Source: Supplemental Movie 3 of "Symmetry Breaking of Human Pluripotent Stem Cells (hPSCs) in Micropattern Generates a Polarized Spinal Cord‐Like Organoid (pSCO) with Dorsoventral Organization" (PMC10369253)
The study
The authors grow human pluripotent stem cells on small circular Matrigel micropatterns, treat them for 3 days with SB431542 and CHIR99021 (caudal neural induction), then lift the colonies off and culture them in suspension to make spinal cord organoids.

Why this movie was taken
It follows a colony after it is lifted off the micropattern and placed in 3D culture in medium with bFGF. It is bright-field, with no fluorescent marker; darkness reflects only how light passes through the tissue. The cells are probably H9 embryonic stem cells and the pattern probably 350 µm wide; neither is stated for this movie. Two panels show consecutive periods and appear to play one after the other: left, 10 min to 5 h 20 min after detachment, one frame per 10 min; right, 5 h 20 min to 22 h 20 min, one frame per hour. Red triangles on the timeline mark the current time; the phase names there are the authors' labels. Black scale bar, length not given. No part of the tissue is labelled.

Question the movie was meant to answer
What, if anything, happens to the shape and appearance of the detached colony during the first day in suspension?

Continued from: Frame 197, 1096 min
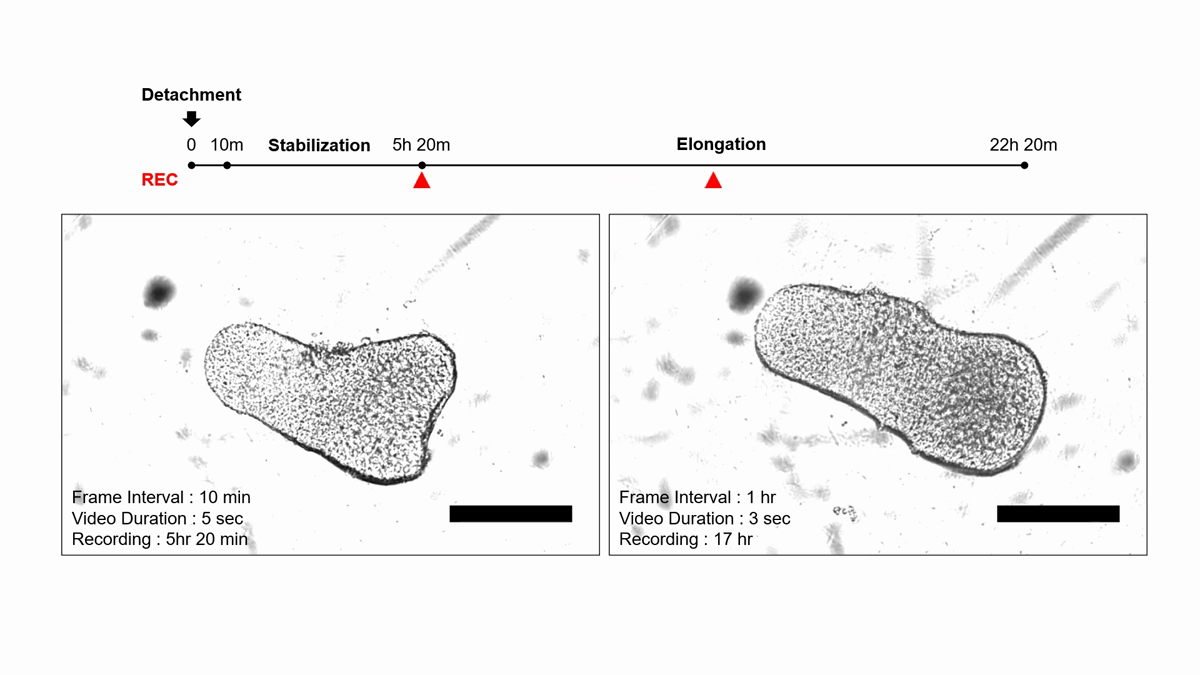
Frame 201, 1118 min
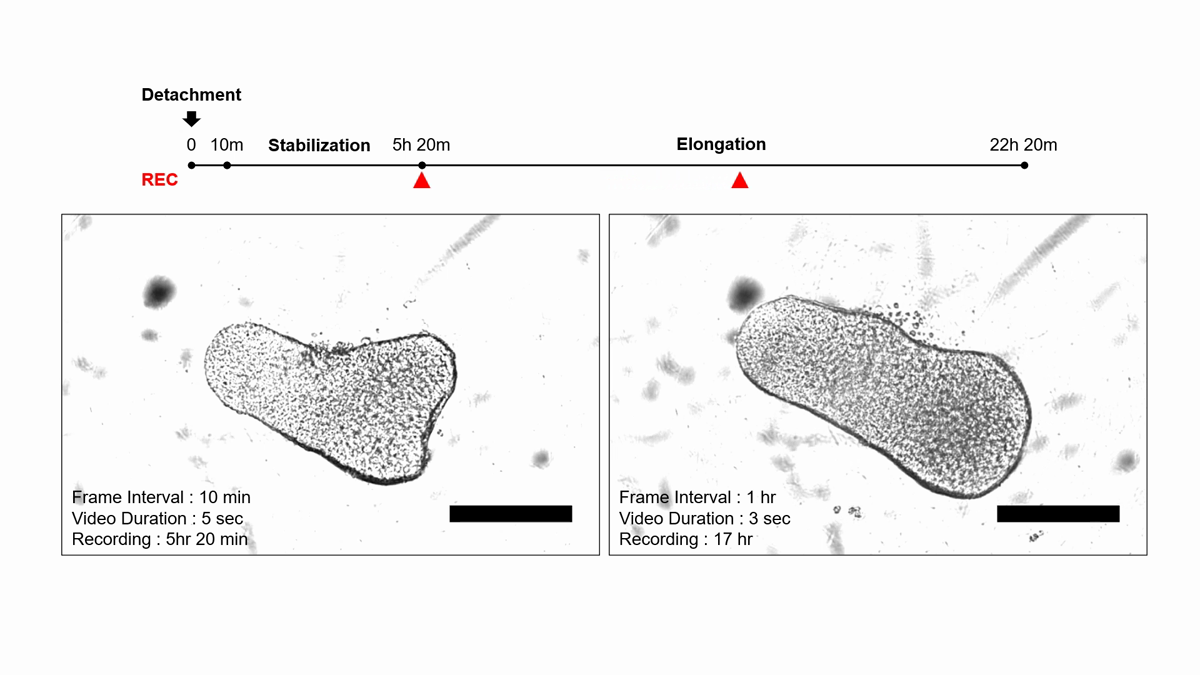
The colony smooths both flanks and turns as a whole while continuing to lengthen at its usual pace. Over one acquired frame, an hour, the steps on the lower flank merge into a smooth inward curve and the notch opposite softens. Cortical tension and adhesion could relax small buckles this quickly. However, the broad head swings farther than the narrow end, and the rim changes around the narrow end, partly doubling along its upper side, so a slight roll may have turned the steps out of view.

End-to-end length rises by 2–3%, in line with the hours before, and the head may be slightly wider; a roll could produce either change on its own, so the trend is stronger evidence than this step. The tissue stays cohesive and two-ended, with the head still denser than the narrow end.

Rounded cells now lie scattered beyond a clean, continuous upper margin, several of them where cells lay before the flank advanced over this spot. Most were therefore probably resting on the dish under the tissue and are uncovered as it turns back. They may have been shed earlier, but the frames cannot show whether they are dying.

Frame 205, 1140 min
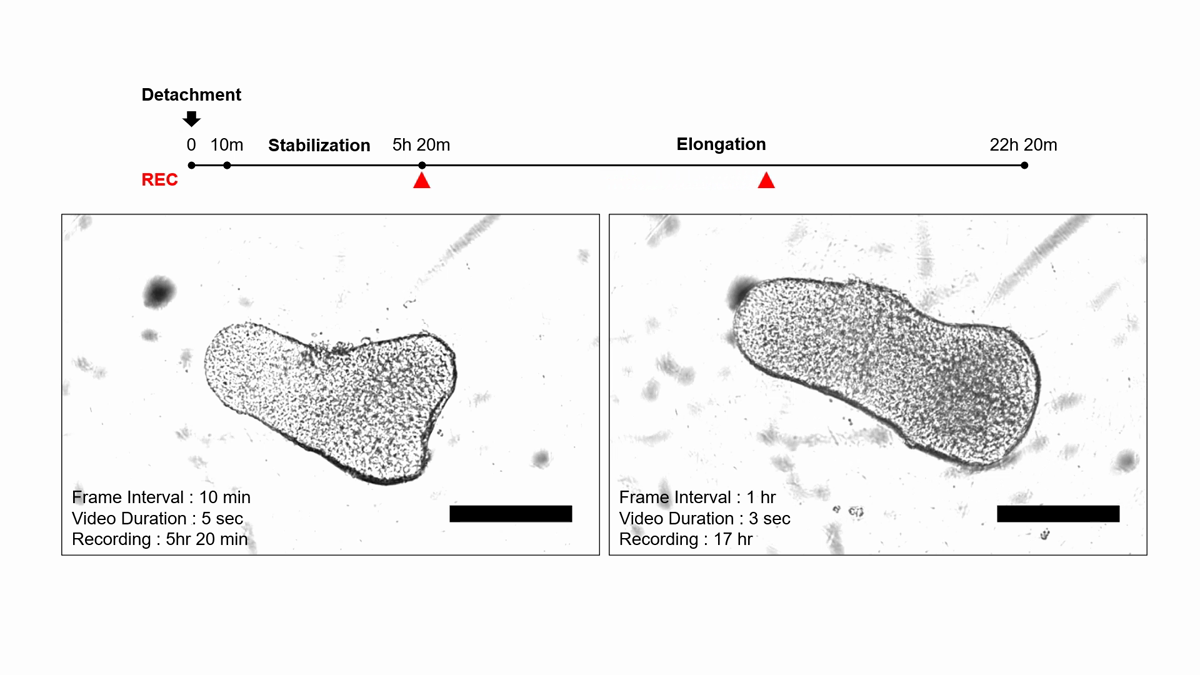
The colony mainly turns and drifts as a whole, with its broad head again swinging farther than its narrow end, over one acquired frame, an hour. End-to-end length rises by only about 1% and the head is slightly narrower across, both within what a roll could produce, so this step alone is weak evidence for elongation. The doubled rim along the narrow end's upper side becomes a single edge, while a small step and kink reappear on the lower flank where it meets the head. Such quick reversals suggest the tissue is rolling or tilting in suspension more than remodelling, although local contraction could also form the kink. The flank's smoothing an hour earlier was then probably at least partly a change of view.

The tissue now covers the place where the scattered rounded cells lay. A few line its upper edge; the rest may be beneath it or swept away.

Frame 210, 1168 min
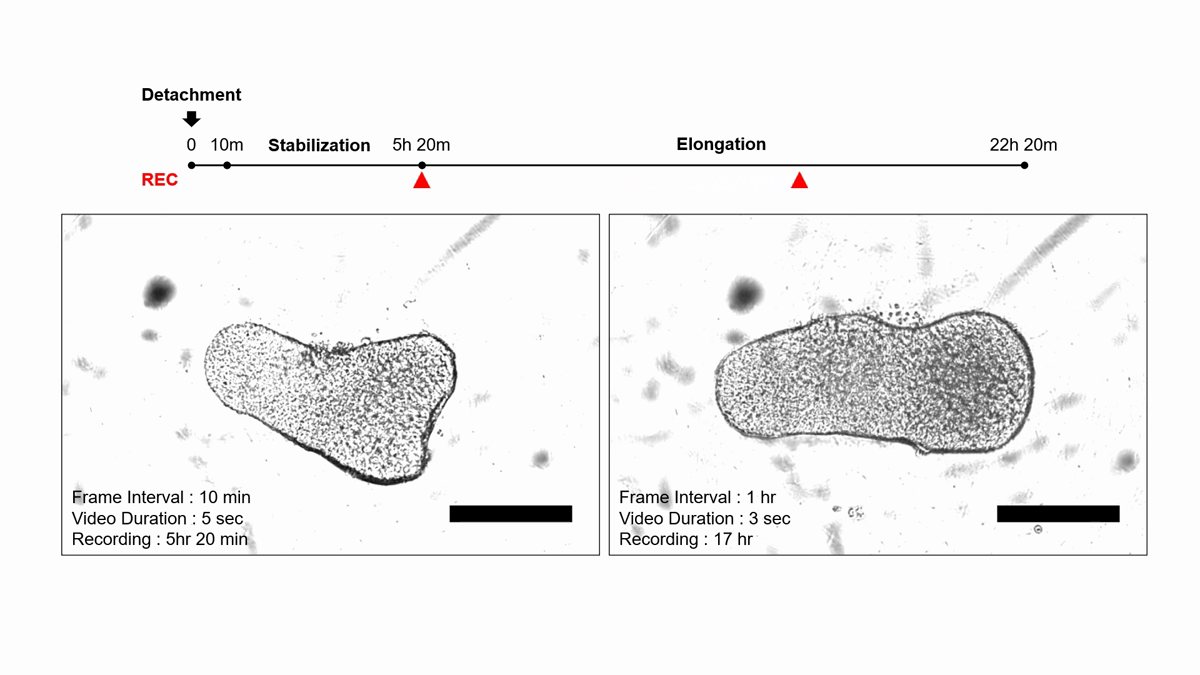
The colony turns almost rigidly over about an hour by the timeline marker, probably one acquired frame. It rotates by roughly 20°, the narrow end now swinging farther than the head, while debris in the dish stays put. Length and head width change by no more than a few percent, so this step shows no clear elongation. Fluid movement or uneven contact with the dish could turn it; nothing here shows active crawling.

The notch, the denser head and the opposite kink all survive the turn, so they are probably real tissue features. Compared with the first panel's last colony, the tissue is about a quarter longer while its broad end is no wider. This fits lengthwise rearrangement better than uniform growth, although tilt still matters.

Rounded cells reappear in the notch, so many were probably hidden beneath the tissue rather than swept away.

Correction: I leaned too far toward rolling as the source of the kink, which now looks more like local buckling or contraction.

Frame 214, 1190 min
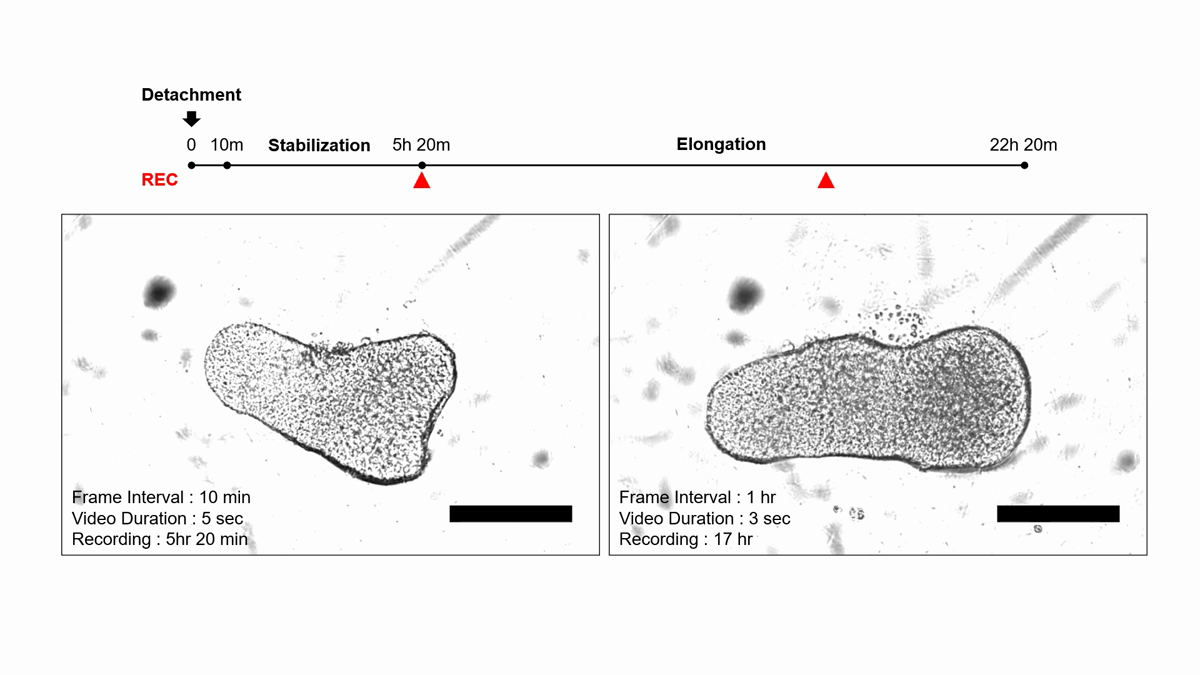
The colony mostly drifts away from its notched flank over one acquired frame, an hour. The narrow end moves slightly farther than the head, so the tissue also turns by a few degrees. It is only about 2% longer and the head is about as much wider, so this step does not by itself show directed elongation, although the gain matches the pace of earlier hours.

The notch and opposite kink persist through a second turn, which supports their being real features. The kink is shallower, perhaps because tension along the margin is relaxing a local buckle, but a faint doubled rim under the head suggests some tilt too. The head stays clearly denser than the narrow half, whose darkness does not change, so the two ends keep their difference in thickness or crowding.

As the tissue withdraws, more rounded cells appear in the notch while those already visible barely move. This supports the idea that many lay beneath it, loose or held to the dish rather than to the colony.

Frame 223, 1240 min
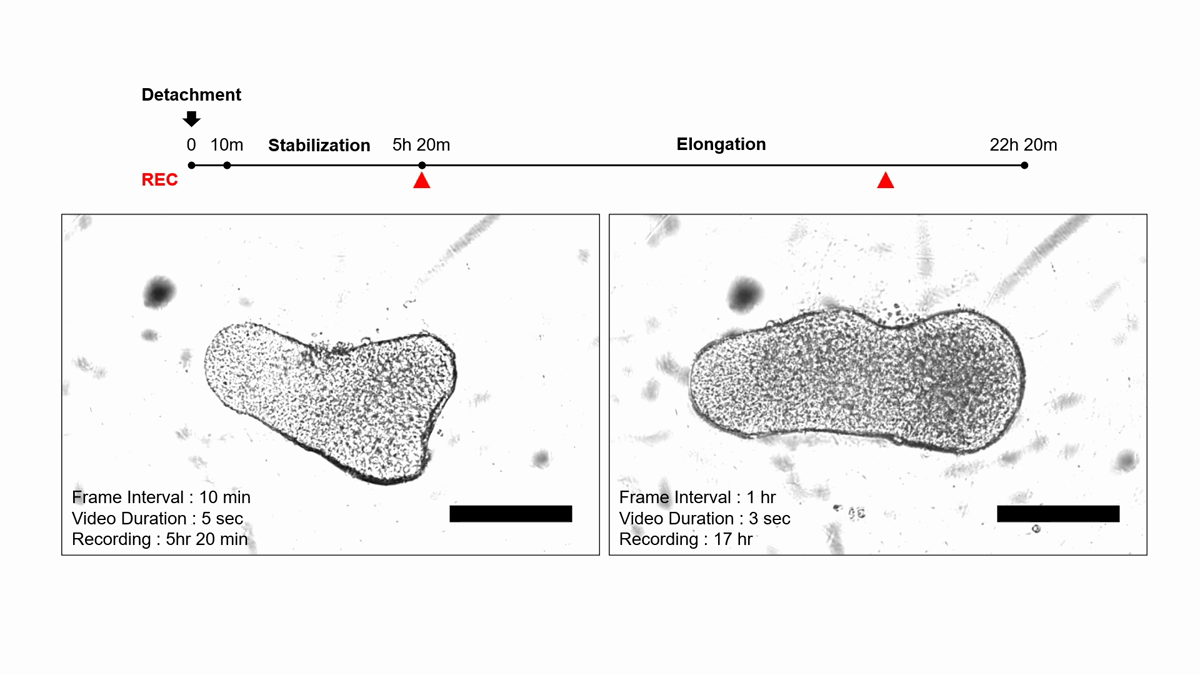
The colony lengthens slightly along its established axis while its two-lobed shape becomes clearer. Over two hourly images it gains about 3% end to end while the head's width stays the same. Growth equal in all directions might add nearly 3% to each dimension in two hours, so the length alone does not separate growth from lengthwise cell movement; the unwidened head is the better hint of direction, and a small tilt could alter both.

The waist at the notch narrows by at most a few percent and the opposite kink eases into a shallow bend, leaving a rounder head. Edge tension could round the head, but it would not by itself keep the notch deep; local contraction or rearrangement across the waist could. The tissue also turns by under 10° and then swings partly back, covering more of the nearly stationary rounded cells. The head remains denser than the pale narrow end.

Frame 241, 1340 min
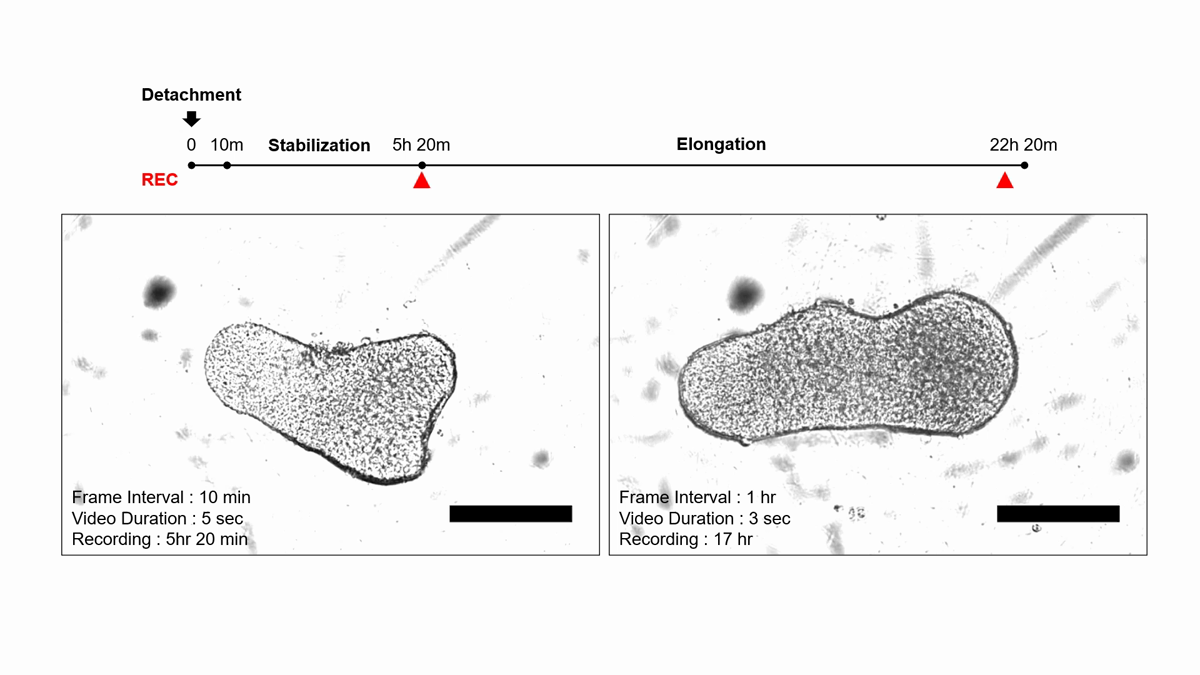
The colony turns by roughly 6° early on, the head swinging away from the kinked flank, and lengthens by about 1.5%, within what a slight tilt could produce. This is the last acquired frame, 22 h 20 min after release; afterwards even loose rounded cells keep their places because the image is held, so the stillness is not evidence that elongation stopped.

The opposite kink merges into a shallow curve, perhaps as margin tension relaxes a buckle, so it proved temporary whereas the notch persists. A small step sharpens beside the narrow end. The tissue covers most of the rounded cells in the notch.

Compared with the first panel's last colony, the tissue is about a third longer, its broad end no wider, its narrow half roughly a sixth wider, and its projected area about two-fifths larger. One cell doubling would lengthen every dimension by about a quarter, so division could supply much of this material, and lengthwise cell rearrangement or residual relaxation probably directed it away from the head; spreading or tilt could contribute. Mouse gastruloids lengthen faster, with convergent extension as well as proliferation (PMC10866519), but no cells are tracked here. Neither identity nor a head–tail axis is shown.

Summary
The colony is a cohesive body of caudalised human pluripotent stem cells. Release from Matrigel leaves its shape to its own adhesion, tension, growth and cell movement. At 10 min it is a folded, ragged, three-lobed piece. The fold resolves within little more than an hour, and by about 2 h 10 min the tissue is a smooth wedge, about a tenth longer than at one hour. Stored elastic stress, cortical actomyosin and cadherin adhesion probably drove this, since division is too slow to explain most of it.

Lengthening then nearly stops from about 2 h 40 min until 5 h 20 min, while the margin smooths and rounded cells collect in the upper bend. From 5 h 20 min the tissue lengthens almost linearly, by roughly 2% an hour, while its broad end rounds into a head. By 22 h 20 min it is about a third longer, with no wider a head, a somewhat wider narrow half and about two-fifths more projected area. Division could supply much of this material while rearrangement probably directs it. Loose rounded cells mostly stay on the dish as the colony drifts and turns over them without breaking up.

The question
The detached colony unfolds, smooths its edge, then elongates into a two-lobed, paddle-like body. The movie answers this clearly for outline and partly for appearance. Frames labelled 10, 132 and 298 min (10, 60 and 130 min by counting acquired images) show the fold resolving. Those labelled 880, 1024, 1140 and 1340 min (6 h 20, 12 h 20, 17 h 20 and 22 h 20 min) show net lengthening, larger than drift or rotation could give, though tilt could alter the amount. Early lightening is partly brighter imaging, because fixed marks on the dish fade too. The later darkening of both ends is not, because those marks stay constant, but one focal plane cannot measure thickness. This is one colony, and the movie does not show mechanism, cell identity or a head–tail axis.

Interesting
1. The narrow lobe present at 10 min remains the narrow end throughout, so elongation follows an early asymmetry. Other imaging in this study shows an outgrowth rising from the disc before release, so this lobe is probably that outgrowth and the head the former base. The continuity is fairly certain, the origin likely but not shown for this colony. Test: film one labelled colony through detachment, and map SOX2 and TBXT before and after.

2. The head is darker than the narrow end from about 2 h onward, and both darken by roughly half between 6 h 20 and 22 h 20 min, perhaps because they thicken or crowd. I am fairly sure of the change, less so of its cause, as focus matters. Test: light-sheet imaging with nuclear and membrane reporters, plus EdU for proliferation.

3. A notch on one flank outlasts several turns, although edge tension should flatten it. Local contraction, differential adhesion or a remnant of the bend between the original lobes could hold it. I am fairly sure it is real, unsure why. Test: image phospho-myosin and N-cadherin, cut the margin by laser, and apply blebbistatin.

